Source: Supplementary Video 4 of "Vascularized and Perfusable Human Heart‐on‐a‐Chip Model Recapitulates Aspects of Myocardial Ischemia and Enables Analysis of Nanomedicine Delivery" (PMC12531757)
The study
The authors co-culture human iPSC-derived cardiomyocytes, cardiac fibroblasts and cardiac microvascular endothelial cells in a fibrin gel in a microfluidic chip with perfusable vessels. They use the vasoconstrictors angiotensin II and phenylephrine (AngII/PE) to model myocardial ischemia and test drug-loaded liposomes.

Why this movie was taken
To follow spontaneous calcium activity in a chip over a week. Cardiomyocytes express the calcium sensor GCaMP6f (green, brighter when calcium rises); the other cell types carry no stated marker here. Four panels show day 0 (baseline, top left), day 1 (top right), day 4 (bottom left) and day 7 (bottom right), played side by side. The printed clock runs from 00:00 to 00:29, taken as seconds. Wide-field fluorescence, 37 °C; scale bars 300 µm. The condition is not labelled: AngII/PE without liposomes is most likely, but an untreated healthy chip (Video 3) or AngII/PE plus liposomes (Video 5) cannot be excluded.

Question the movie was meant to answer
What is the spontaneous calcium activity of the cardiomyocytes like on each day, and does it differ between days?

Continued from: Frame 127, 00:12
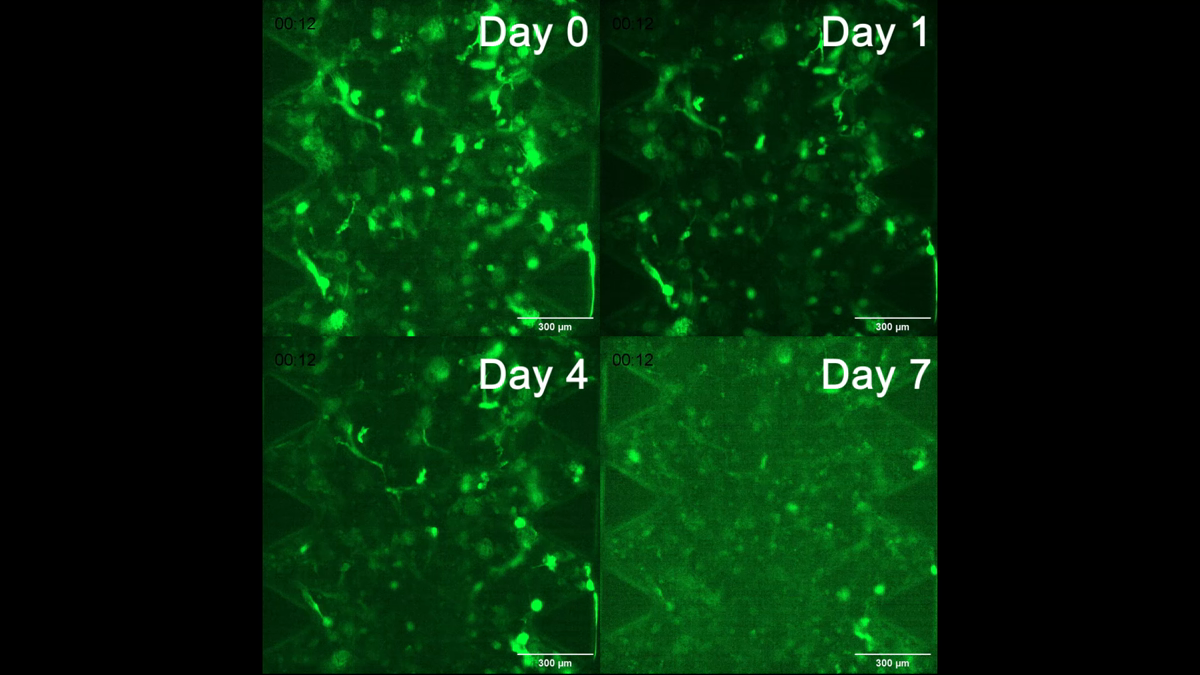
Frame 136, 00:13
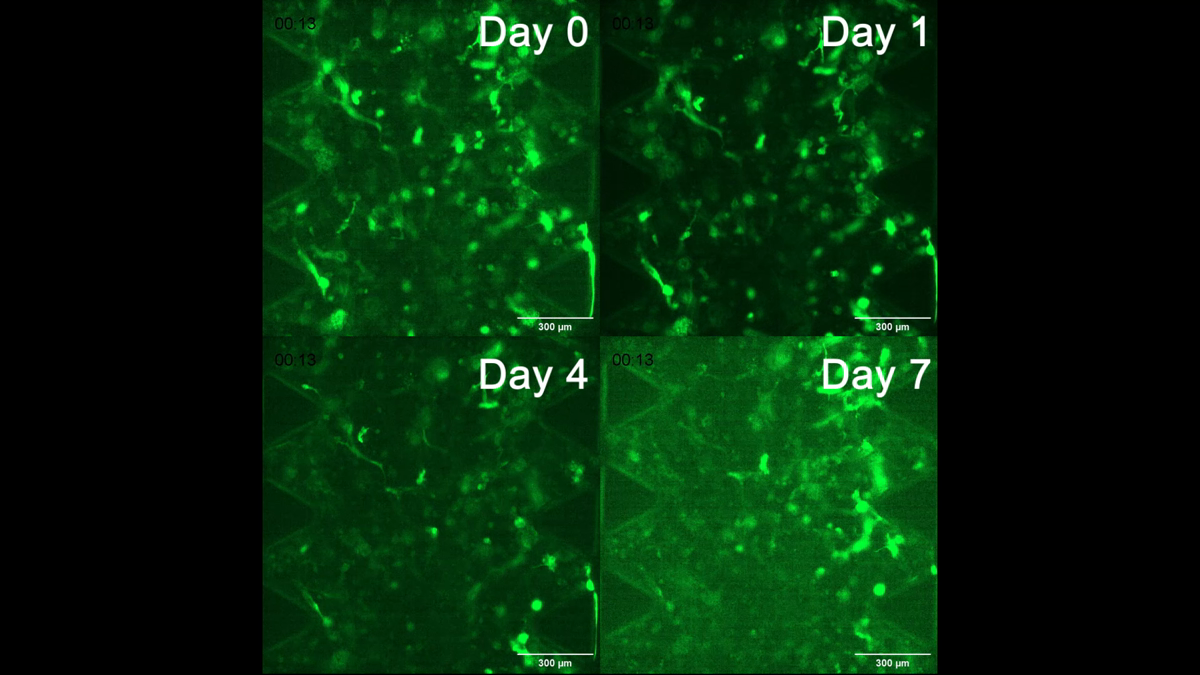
The day 7 network fires a second beat from the right, so the right-sided start at 00:07 was not a one-off. Calcium rises first in the star-shaped cell by the right post and the round cell beside it, then in the chain. The upper right cells and the short cells in the middle follow within a few tenths of a second. The gap of 5.6 seconds suggests a second pacemaker site, or repeated excitation from outside the view. The forked and long cells on the left again stay dim, which strengthens the case for block toward that side. The lower right cluster was already high and falls as this beat grows. The lower round cell near it jumps about 0.4 seconds before this beat but did not before the last one, so neither looks like a regular trigger.

Days 0 and 1 are slowly clearing calcium. The day 1 lower right cluster flares about half a second behind the right-post chain, whereas last time the two fired together, so its lag is not fixed. The upper left post cell on day 4 rises about 3.6 seconds after the wave began, sooner than after the previous waves, another sign of a separate rhythm.

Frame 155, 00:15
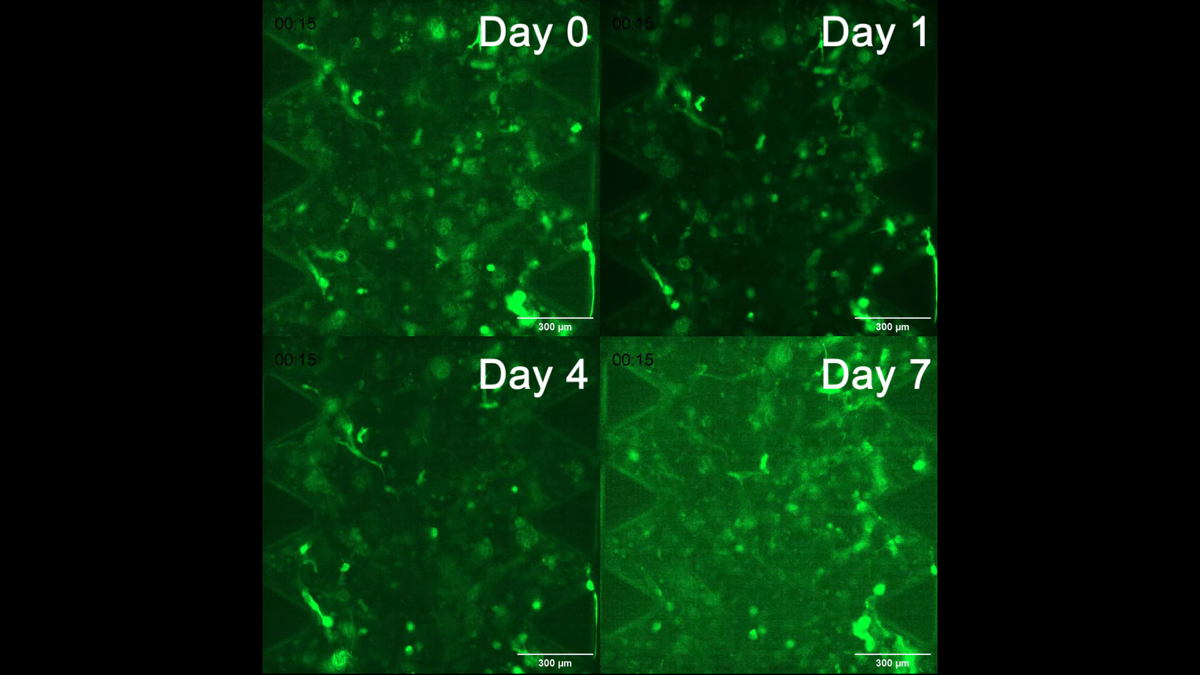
The day 4 network starts another beat from the lower left. Calcium rises in the long cell there, and the forked cell brightens along its branches by 00:15, while the middle and most of the right side stay dim. The interval is about 5.4 seconds, like the earlier ones, so both rhythm and origin are steady. The upper part of the forked cell fired about 1.5 seconds before the long cell and roughly four seconds after its own last firing. It thus keeps its own rhythm and is not a prelude to the beat.

Elsewhere the waves clear and other cells take over. On day 0, the speckled right-post cell, the ring-shaped cell and a far-right cell rise first, then the lower right cluster flares strongly, 2.5 seconds after the right-post chain. That lag has grown by about half a second with each beat, which points to a separate, slightly slower rhythm. On day 7, the cluster rises 1.6 seconds after the wave began, sooner than in earlier beats, so there it runs slightly faster than the network. The speckled cell on day 4 begins to brighten before the new front reaches it, so independent pacing is likely there too.

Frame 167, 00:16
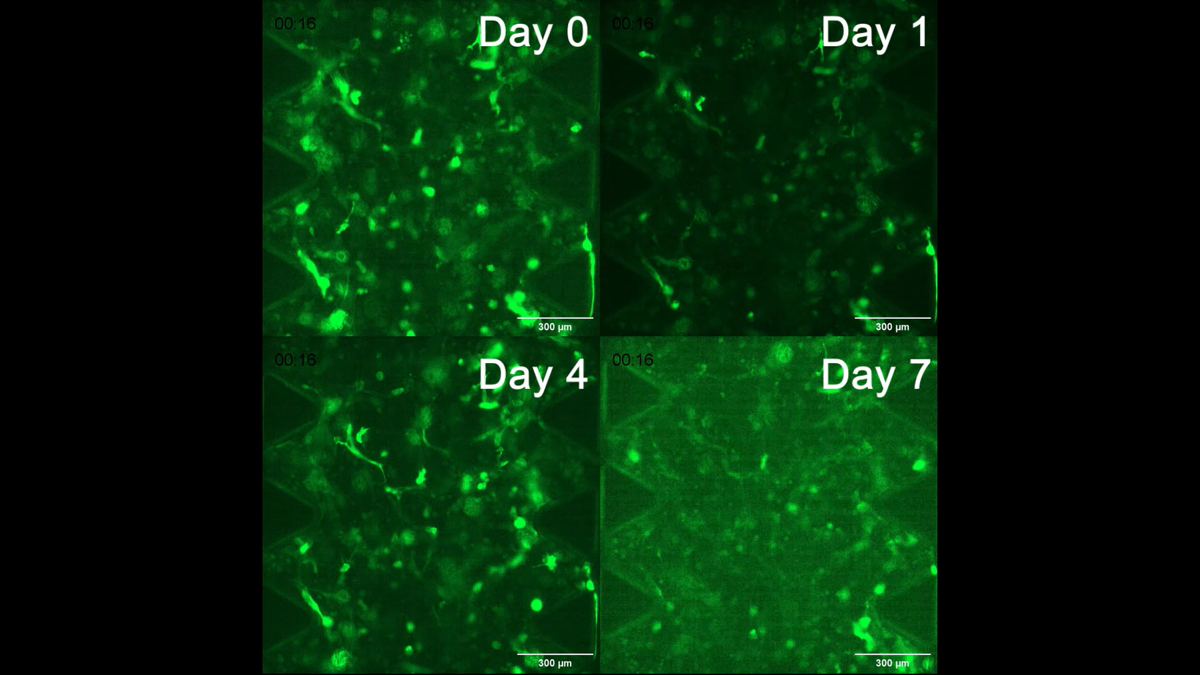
The day 4 network completes its fourth beat and again stalls on the way. The forked cell holds high calcium for roughly half a second while the middle stays dim. The round cell in the centre then fires, followed by the short middle cell, and the upper right and right-post cells fill within a few tenths of a second. The cell beyond the forked cell's tail once more waits until its right-hand neighbour has fired. The same order and pause in three successive beats strengthen the idea that the tail crossing fails and that a few central cells carry the wave across.

Day 0 starts its next beat 5.2 seconds after the last, in the long cell and its neighbours. The upper forked cell fires half a second earlier, four seconds after its own last firing, so it keeps its own rhythm. A round middle cell, quiet in the three earlier beats, also flares alone just before the wave.

Day 1 relaxes while the speckled right-post cell and an upper left post cell light up. Day 7 clears calcium, yet its lone left-post cell rises again, about four seconds after its last firing, which supports independent pacing.

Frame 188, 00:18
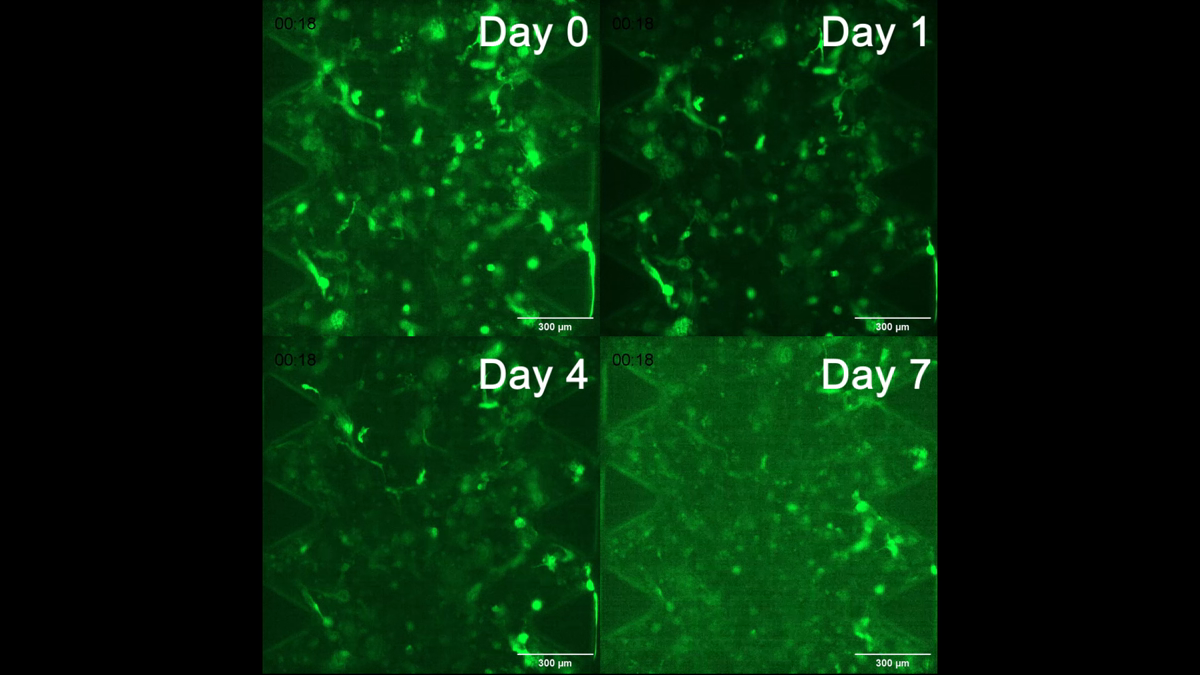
The day 7 network starts a third consecutive beat from the right, 5.7 seconds after the last. Calcium rises abruptly in the round cell, the star-shaped cell and the chain beside the right post, while the middle and left are still dim. The repeated interval favours a persistent right-sided pacemaker or regular input from outside the view. The lower right cluster had already lost much of its calcium before this beat, which further weakens the idea that it triggers these waves.

Day 0 completes its wave: the upper right and right-post cells fill within about half a second, then slowly begin to clear. The lower right cluster again loses calcium while its neighbours fire, so it stays out of phase.

Day 1 fires from the lower left after 6.3 seconds, the long cell leading the forked and upper right cells. Day 4 relaxes while other cells rise in turn: the lower right cluster first, now only about 0.4 seconds behind the front instead of 0.8, then the far-right and upper left post cells. A changing lag suggests the cluster is not simply recruited by the wave on day 4 either.

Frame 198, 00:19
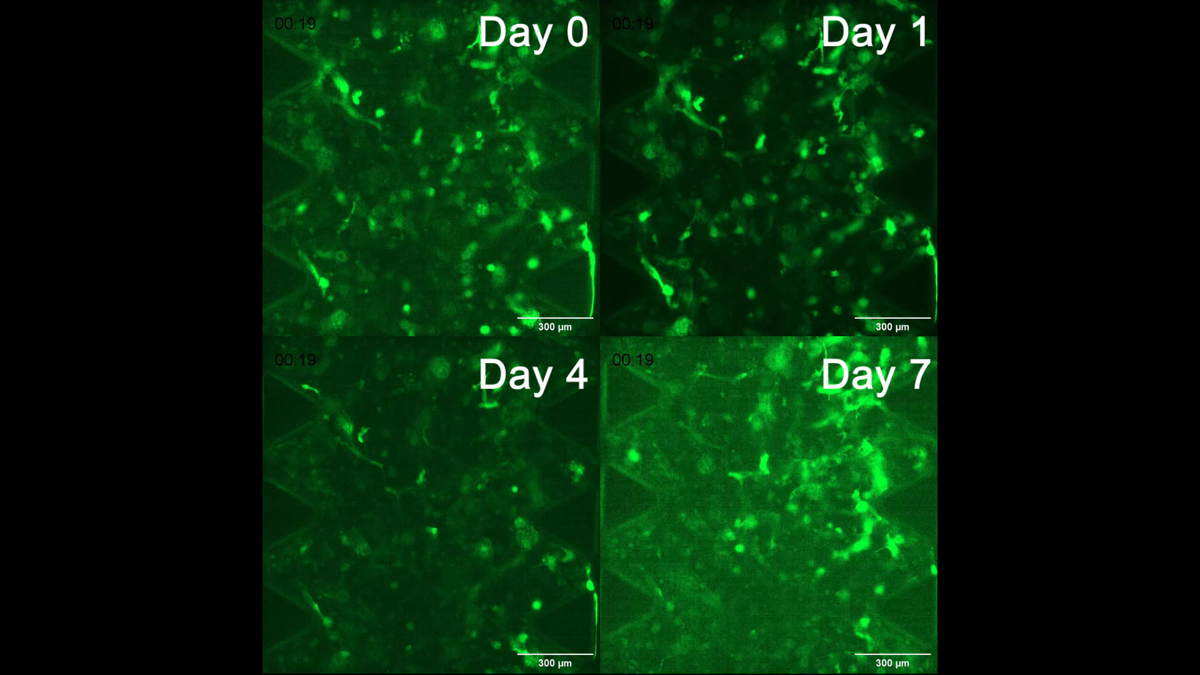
The right-sided day 7 beat spreads across most of the tissue but again stops short of the left. After the right-post chain, calcium rises in the upper right cells and the short middle cell, then in the central cells and upper middle, within about half a second. Excitation reaches the cell beyond the forked cell's tail and, last, large dim cells just below the forked cell, yet the forked and long cells stay dim. Day 4 beats pause at the same border between the left group and the rest, so sparse junctions along it may slow conduction from one side and block it from the other. A mismatch between a small current source and a large load is known to block conduction in one direction (PMC4217357). The lone left-post cell fires at the end, about four seconds after its last firing, which favours its own rhythm over arrival of the wave.

Day 1 completes its wave as the right-post chain and star-shaped cell fill with calcium. Day 0 mostly relaxes, while the upper forked cell re-brightens alone, again about four seconds after its last firing, and the lower right cluster starts its rise. On day 4, the speckled right-post cell rises as most others clear calcium.

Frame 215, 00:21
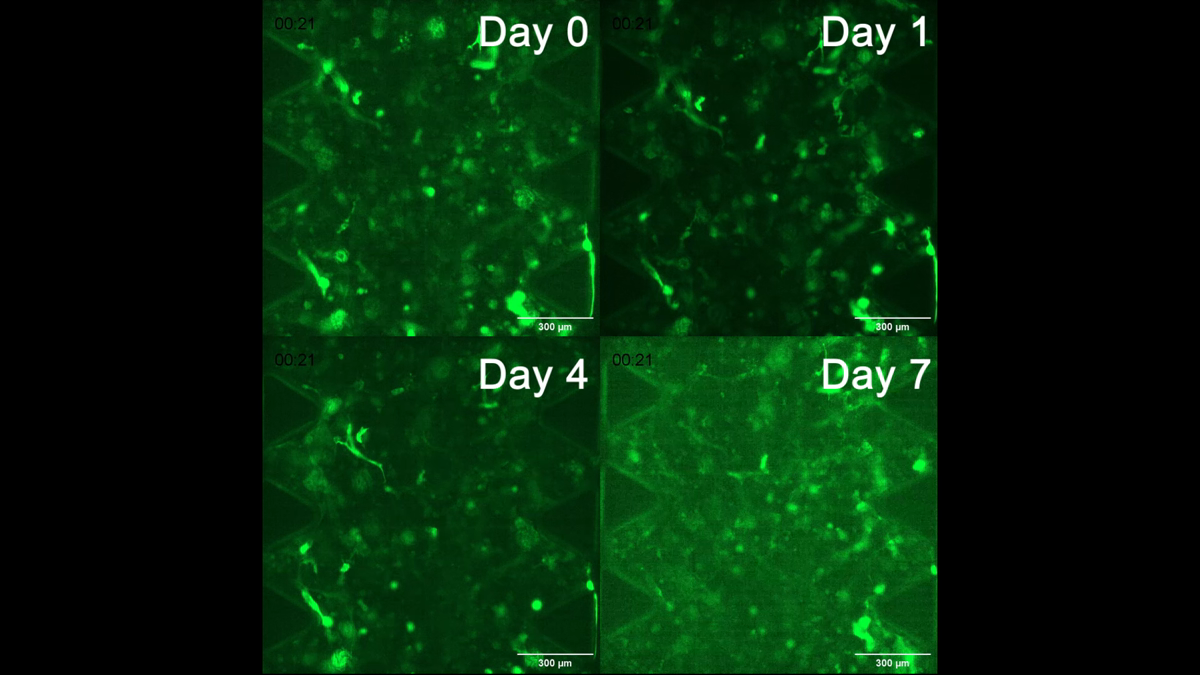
The day 4 network starts its fifth beat from the lower left, 5.4 seconds after the last. Calcium rises in the long cell and the speckled cell below it, then fills the forked cell a few tenths of a second later. The forked cell is still high at 00:21 while the middle stays dim, so the wave is pausing at the same border for a fourth beat running. This time the long cell clearly leads, so the forked cell's early local rise is not needed to start a beat.

Day 0 is starting its next wave: the long cell and its neighbours by the lower left post brighten while cells that fired between beats, such as the ring-shaped cell, are still high.

On day 7 the right side clears calcium without recruiting the left, a third consecutive blocked beat. Its lower right cluster flares about one second after the wave began, then the far-right cell follows. The cluster also fires on days 0 and 1, about 3.0 and 0.9 seconds behind the right-post chain. Its lag has grown beat by beat on both days and shrunk on day 7, so it is probably a separate pacemaker, slower than the network on days 0 and 1 and faster on day 7.

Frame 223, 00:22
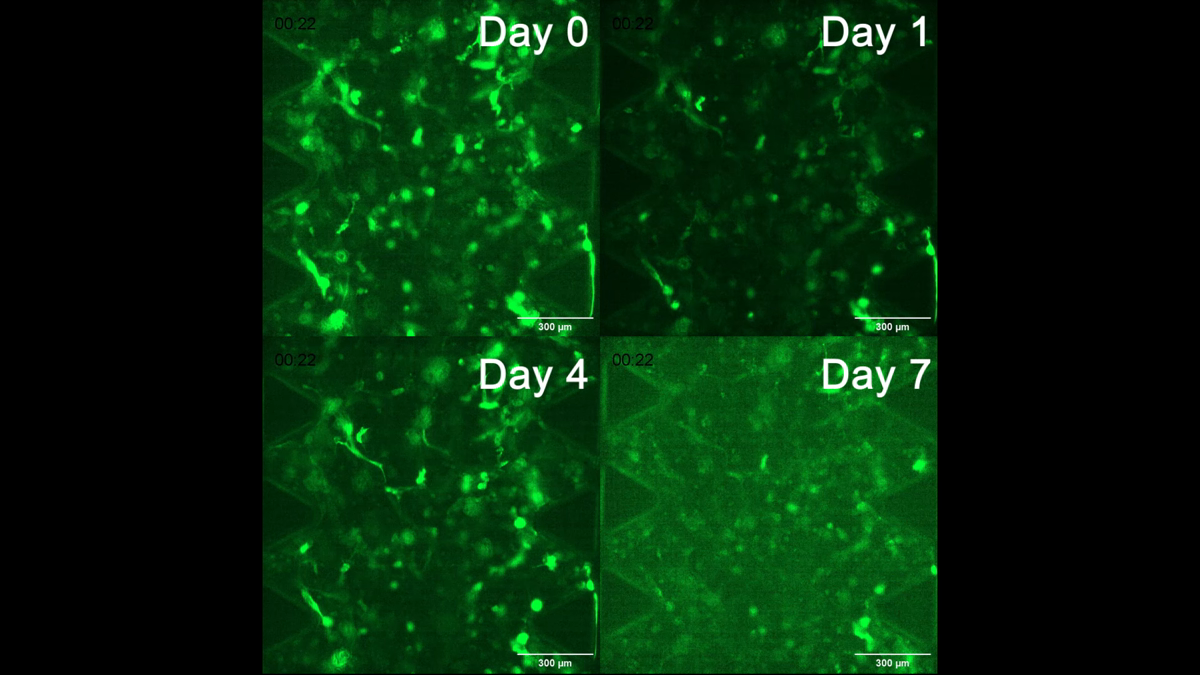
The day 4 network gets past its bottleneck and completes its fifth beat. Calcium rises first in the round cell in the centre, then in the short middle cell, and the upper middle, upper right and right-post cells fill within the next few tenths of a second. The cell beyond the forked cell's tail rises only after the short middle cell, so it is probably excited from the right, and the slow step again lies between the left group and the centre. The lower round right-hand cell was already rising before the front arrived, although it followed the front in the first three beats, so it keeps its own time. The lower right cluster rises almost with the front.

Day 0 fires 5.3 seconds after its last beat. From the lower left, calcium spreads to the forked cell, the tail cell and short middle cell, the upper right and last the right-post chain, with no stop at the tail. That crossing is therefore probably better coupled on day 0 than on day 4. The speckled and ring-shaped cells lose calcium as this front passes.

Day 1 keeps clearing calcium, apart from a small cell below the long cell that brightens. Day 7 rests between beats as its lower right cluster declines.

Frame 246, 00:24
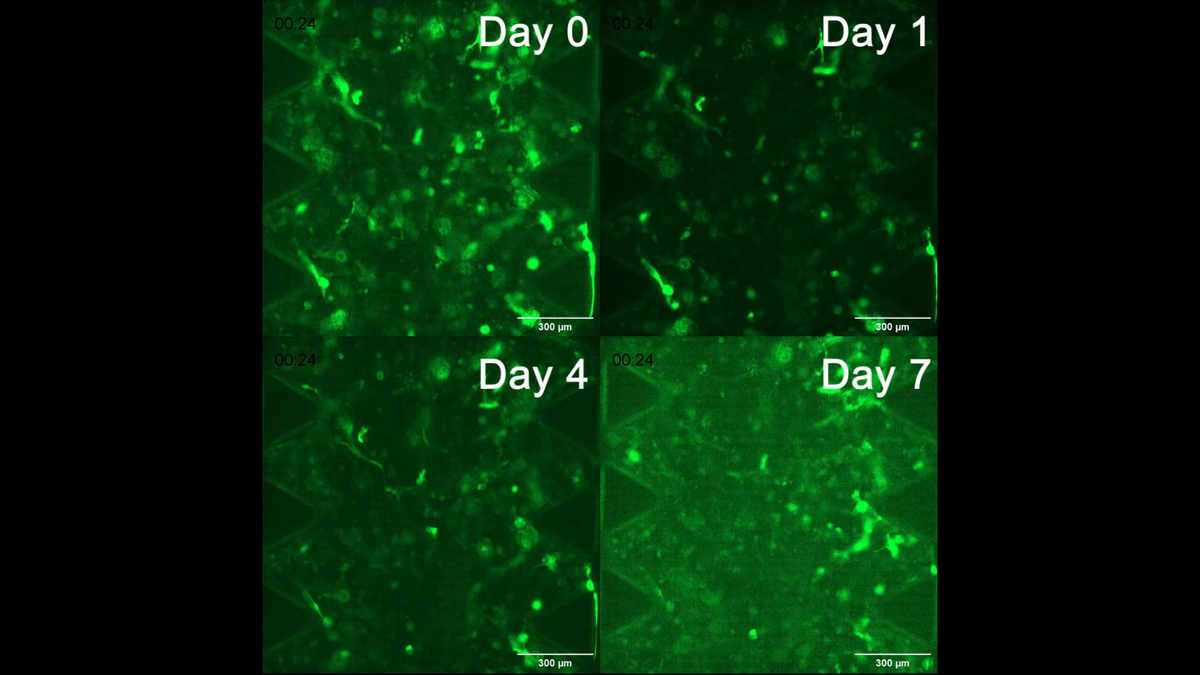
The day 7 network fires a fourth beat from the right, 5.6 seconds after the third. Calcium stays low there until just before 00:24, then jumps in the round and star-shaped cells and the right-post chain, while the forked and long cells remain dim. The lower right cluster had already faded, so it does not appear to trigger this beat. The lone left-post cell rises about 0.7 seconds earlier. It has kept a roughly four-second rhythm while its timing drifts against the right-sided beats, strong support for independent pacing.

Day 1 begins its next beat 6.4 seconds after the last: the long cell has brightened while the middle and right-post chain are still relaxed.

Days 0 and 4 clear calcium slowly, losing half of their rise in roughly one and a half to two seconds, while other cells fire. The speckled right-post cell brightens on both days, an upper left post cell and isolated round cells on day 4. On day 0 the lower round right-hand cell flares well after the wave, so this cell was already out of step at baseline.

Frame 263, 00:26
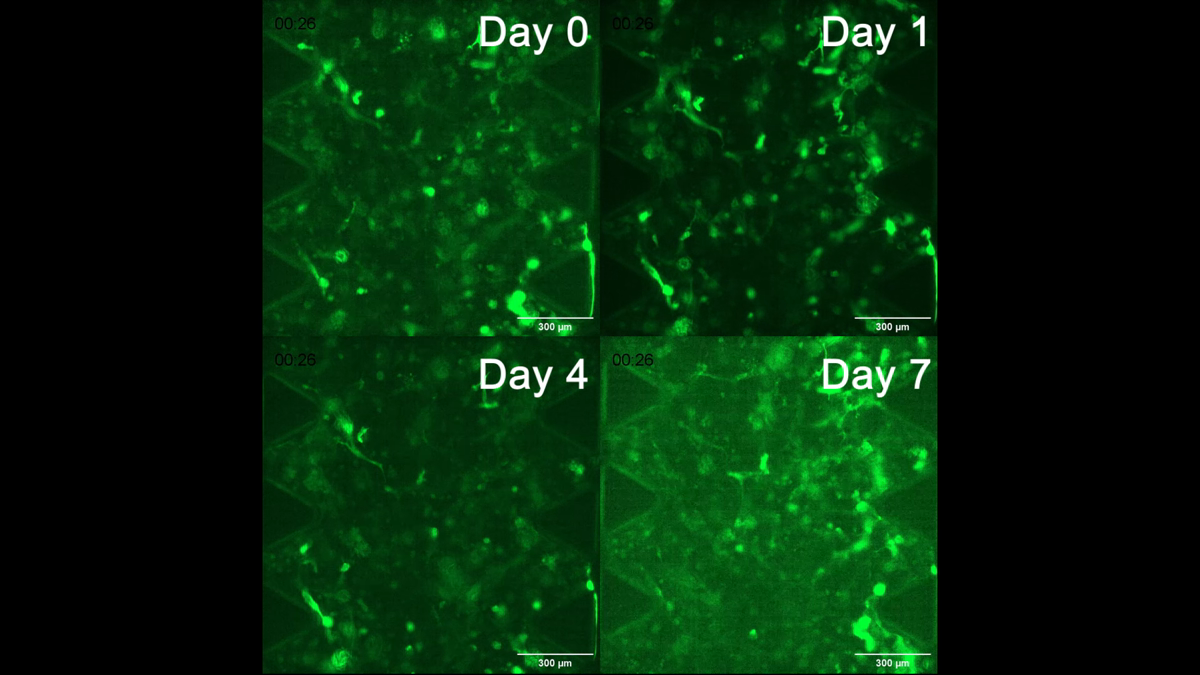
The day 7 network repeats its right-sided beat and is blocked a fourth time: calcium spreads from the right-post chain to the short middle cell and its thin branches, then to central cells, but the forked and long cells stay dim. The lower right cluster flares about a second after this wave begins.

On day 0 the same cluster flares 3.5 seconds after the right-post chain, while most cells relax and the ring-shaped cell and lone round cells rise. It fires every 5.7 to 5.8 seconds, against 5.3 for the network, so its lag has grown steadily from 1.6 seconds at the start. Neither delayed recruitment nor entrainment by each beat would produce that drift, so the cluster is probably an independent pacemaker, poorly coupled to the network even at baseline.

Day 1 completes its wave: calcium rises in the forked cell, then in the middle, upper right and right-post cells, within about half a second and without an obvious stall. Day 4 starts its sixth beat in the long cell and its neighbours after about 5.5 seconds, while the middle stays dim; the upper forked cell had fired slightly earlier on its own rhythm.

